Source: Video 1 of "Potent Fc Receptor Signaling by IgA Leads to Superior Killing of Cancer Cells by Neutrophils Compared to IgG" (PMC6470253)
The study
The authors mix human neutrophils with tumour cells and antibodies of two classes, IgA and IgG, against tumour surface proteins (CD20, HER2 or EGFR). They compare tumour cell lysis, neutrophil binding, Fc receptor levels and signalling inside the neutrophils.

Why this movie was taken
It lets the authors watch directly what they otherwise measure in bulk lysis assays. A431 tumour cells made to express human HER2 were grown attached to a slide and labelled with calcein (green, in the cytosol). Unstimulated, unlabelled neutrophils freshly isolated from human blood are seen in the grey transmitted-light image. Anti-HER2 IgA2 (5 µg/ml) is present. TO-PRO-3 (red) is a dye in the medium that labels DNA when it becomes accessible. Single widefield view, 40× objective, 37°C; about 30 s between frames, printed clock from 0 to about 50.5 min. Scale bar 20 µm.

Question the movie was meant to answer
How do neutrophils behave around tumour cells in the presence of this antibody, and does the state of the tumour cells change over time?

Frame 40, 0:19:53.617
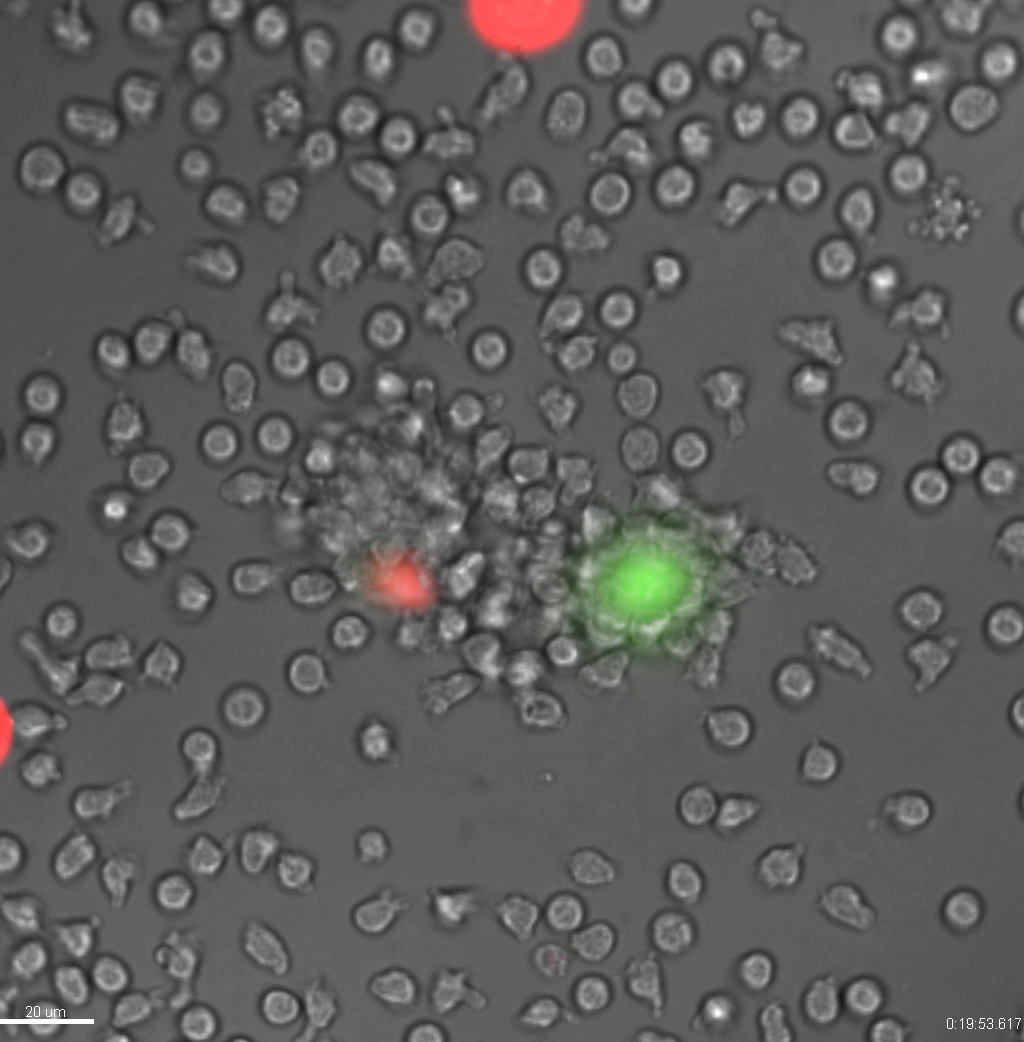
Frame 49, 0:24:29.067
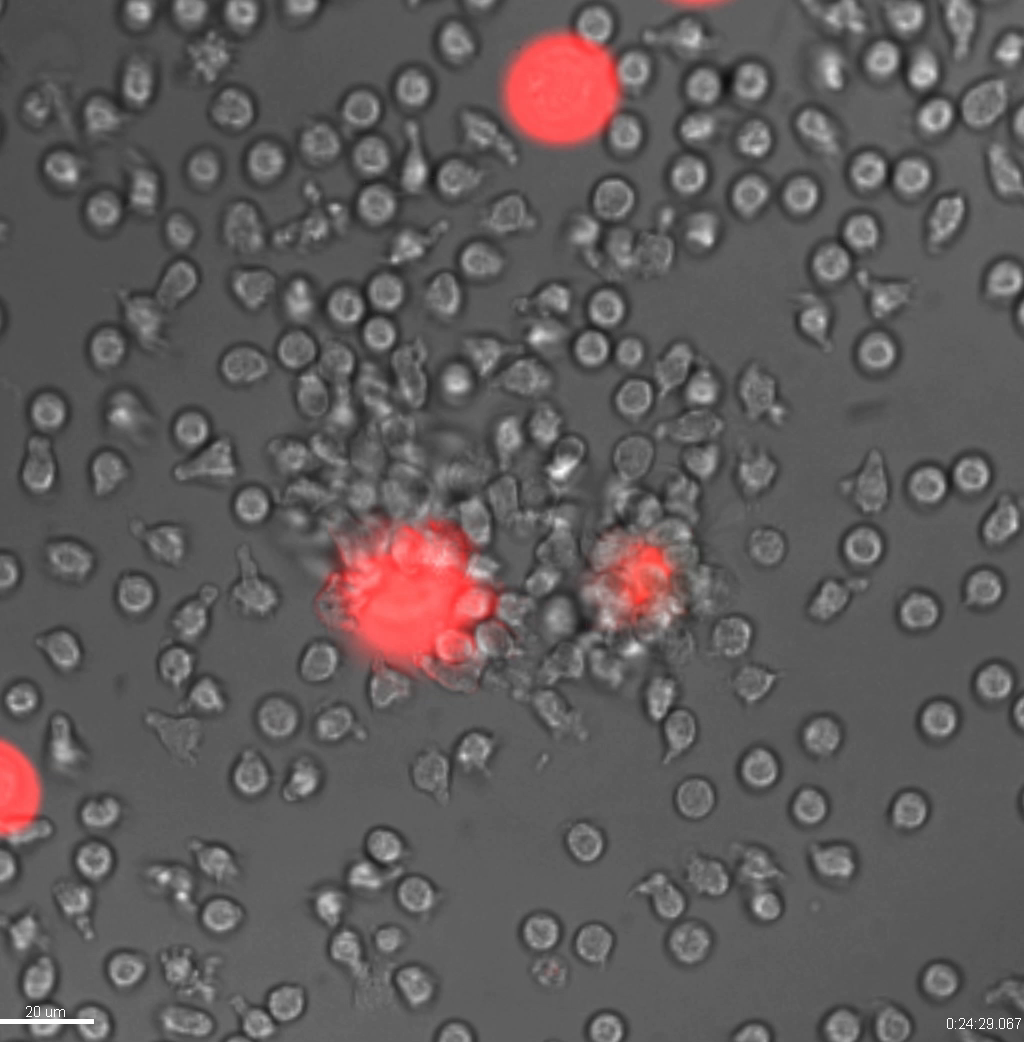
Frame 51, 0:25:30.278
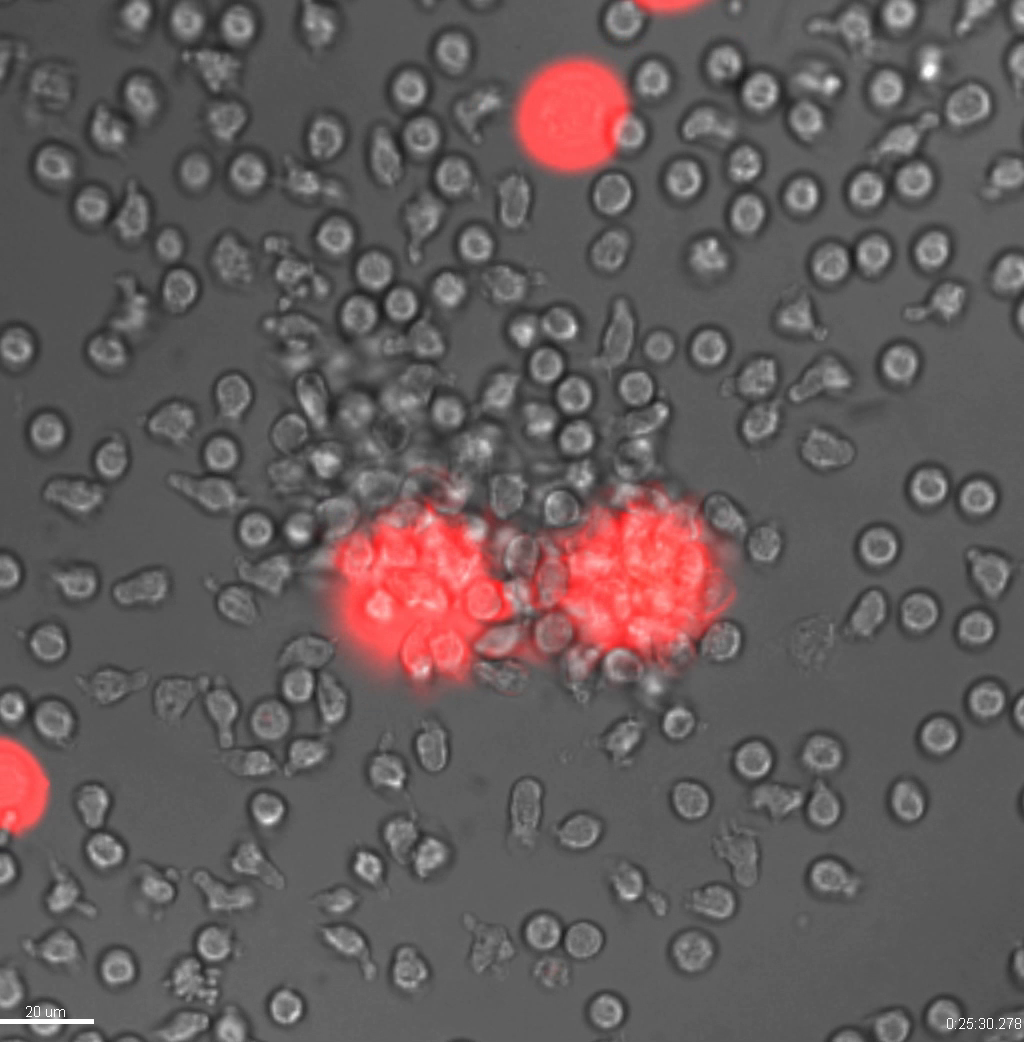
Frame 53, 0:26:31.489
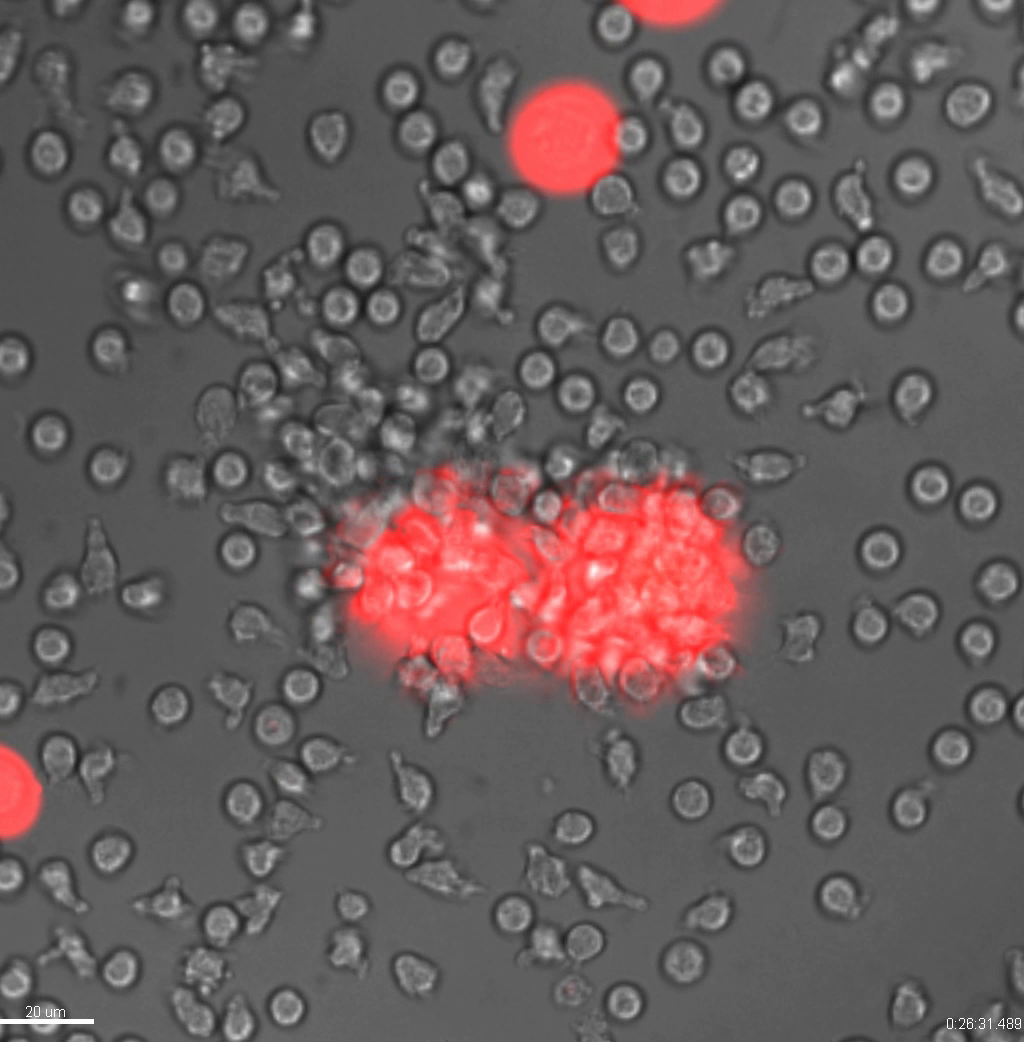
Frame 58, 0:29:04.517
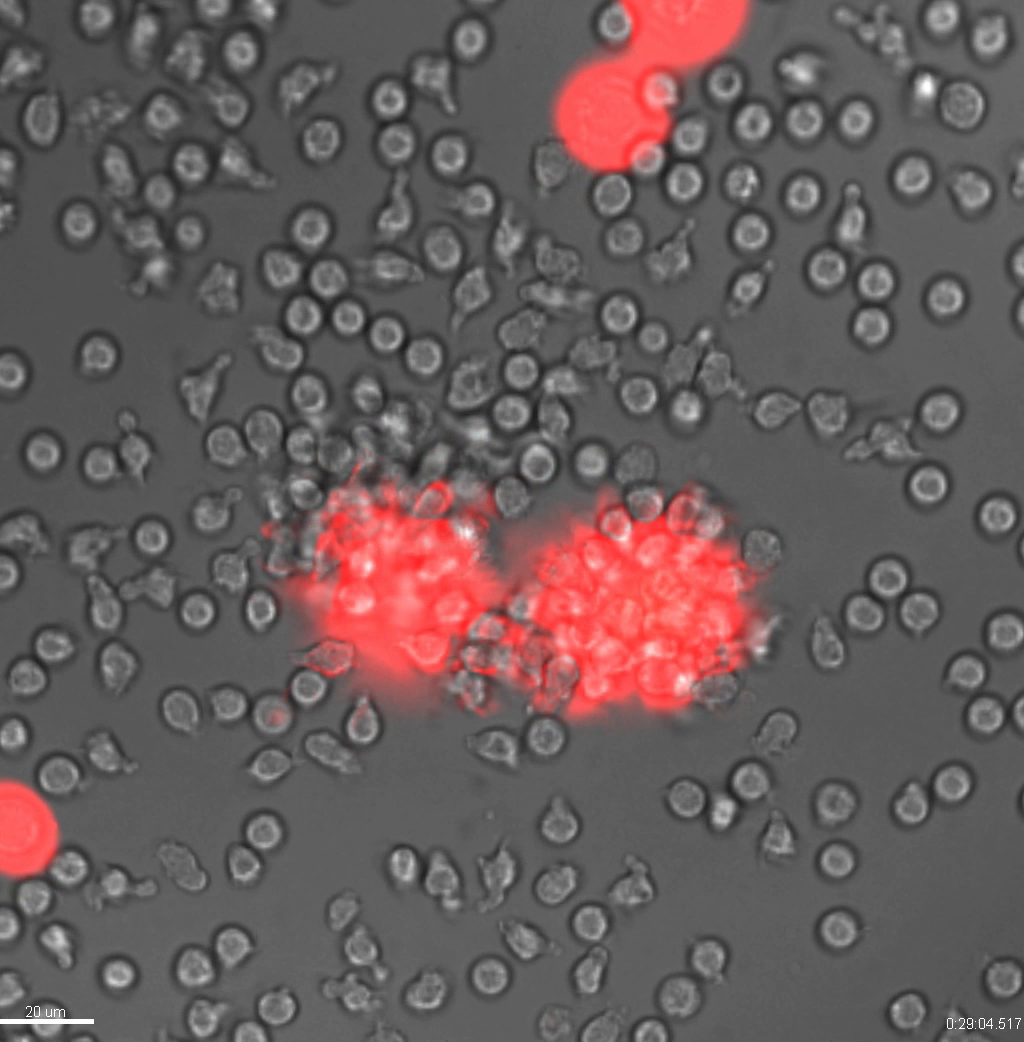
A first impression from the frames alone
Targets killed under neutrophils spread TO-PRO-3-positive material to about twice the width of an ordinary corpse, and the second does so in an abrupt step. Seen: after calcein loss each target shows only a small TO-PRO-3 patch. The signal then expands to about 45-50 µm and becomes scalloped and frayed by neutrophils. The second target goes from about 19 to 35 µm between two consecutive frames (about 25:00 to 25:30). The drifting corpses stay smooth discs of a little over 20 µm. Established: neutrophil proteases can cleave histones and loosen chromatin. Inference: killing has a second stage after plasma-membrane failure, in which the nuclear envelope fails and chromatin is expelled into the swarm, making a trap-like gel out of target DNA rather than neutrophil DNA. The step argues against slow dye entry alone. Saturation, blur and neutrophil DNA remain alternatives.

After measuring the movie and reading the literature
DNA-dye glow outgrows tumour cells killed by neutrophils
In both tumour cells seen dying inside a cluster of neutrophils, a DNA-dye signal grew over four to nine minutes to 1.7 to 2 times the width of other dead cells in view and shed small stained pieces, but overexposure hides how much is real spread and whether the DNA is the tumour's or the neutrophils'.

The tests that would settle this cannot be run here: there is no unclipped image, no tumour-DNA or neutrophil-DNA label and no nuclear-envelope marker. One test I could run, brightness scaling, went against real spread for one of the two cells.

Neutrophils gather on two antibody-coated tumour cells, each rounds, and calcein escapes (left between frames 37 and 38, right between 44 and 45). TO-PRO-3, which marks accessible nucleic acid, then appears as a small patch inside each rosette. In 2 of 2 targets the signal outgrows an ordinary dead cell: at a fixed threshold the left rises from 10 to about 45 µm in some seven and a half minutes, and the right from 11 to 45 µm in two and a half. Intact corpses in this movie measure 22-25 µm. The right jumps from 19 to 36 µm between frames 50 and 51, at every threshold tried and without refocusing. The left shows no step, so abruptness is 1 of 2.

How much is real spread? Over half the red pixels are clipped. A living calcein target casts a halo to 39 µm, and an unswarmed corpse in the IgG movie also grows about 20%. Brightening earlier frames thirtyfold reproduces most of the left target's growth but not the right's. The best evidence for spread is that small separate red pieces lie near the clumps in 26 of 30 body-frames, against 1 of 55 and 2 of 82 for corpses. These are repeated views of few bodies, and clumps hold more neutrophils. I judge outward movement of stained material somewhat more likely than not.

Whose material it is remains open. It starts inside the target, which favours the tumour cell, but neutrophil DNA or released RNA could contribute. Nuclear failure, expulsion and a gel-like trap are untested. Later the discs shrink to about 36 µm while a large corpse keeps its size, which could be compaction, loss or dimming of halo.

No other movie can test repetition: the IgG movie has dye but no killing, and the other IgA movies have killing but no dye. Figure 1E prints stills showing the enlarged discs; the passages read use the dye only as a death marker. The nearest paper opened shows neutrophils releasing chromatin in zebrafish swarms. What is left as new is a time course in two cells with source unknown; ten title-and-abstract searches found no description of it.

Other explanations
(A) Brightening with out-of-focus halo and clipping, no real spread: about 22% as the whole explanation. For: clipping; calcein halo to 39 µm; the left target can be largely reproduced by brightening; an unswarmed S2 corpse also grows about 20%. Against: the right target is not reproduced, and separate red pieces are seen.

(B) Neutrophil DNA by NETs or neutrophil death in the rosette: about 20% as the main source. For: final size is compatible with target plus neutrophil shell; IgA-induced NETs were detected at 4 h in a related system; swarming neutrophils release chromatin in zebrafish; pieces could be neutrophil nuclei. Against: red begins inside the target and growth is essentially complete about 4 min (right) to 9 min (left) after calcein loss; some rim neutrophils have dark interiors. The clipped core cannot be read.

(C) Slow dye entry into an unexpanded cell: about 3% alone. For: gradual brightening on the left. Against: final width exceeds corpses and the earlier calcein body.

(D) Released RNA or cytosol rather than chromatin: cannot be excluded; it is a variant of the main account. Corpses stain as whole discs.

(E) Focus jump, cut or repeated frame at the step: not supported.

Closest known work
Nearest opened: PMC8298094 (passages): swarming zebrafish neutrophils release chromatin, shown with a neutrophil histone reporter. Same: stained DNA within a swarm. Differs: source shown to be the neutrophil; trigger is tissue damage. Left as new: only the time course of a DNA-dye signal outgrowing a killed tumour target, in 2 cells, with source unknown.
PMC6470253 (source; passages, Figure 1E, supplement opened): same cells; dye as death marker.
PMC13605220 (opened, passages): IgA/IgG, human neutrophils, tumour cells; swarming, killing, and NETs assayed at 4 h and 24 h. Passages read do not describe target DNA spread.
PMC6138659 (opened, passages): chromatin swelling ruptures nuclear envelope then plasma membrane in NETosis. Differs in cell; here plasma-membrane failure is seen first and the nuclear envelope was not imaged.
PMC3463874 (opening only, not opened): PAD4 overexpression decondenses chromatin in U2OS tumour cells into NET-like structures; no neutrophils.
PMC8486838, PMC12711694 (titles/openings only): neutrophil elastase or a therapeutic elastase kills cancer cells; histone H1 link in the second.
PMC5261016 (opening only): chromatin components are released in extensive cell death.

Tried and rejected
Focus jump or splice at frames 50-51: not supported. Threshold effect as cause of the step: it persists at thresholds 5-100. Brightness scaling up to 30-fold with pedestals 0-20: fails to reproduce the right target but largely reproduces the left. Edge steepening as general proof of real growth: dropped, inconsistent. Rim outlines as proof of DNA coating: dropped, similar optics on an S2 corpse. Global bleaching as cause of late shrinkage: the isolated large corpse keeps its size. Repeat in S3-S5: no DNA dye shown. Late corpse diameters at thresholds 15-30 are inflated by touching discs and were not used.

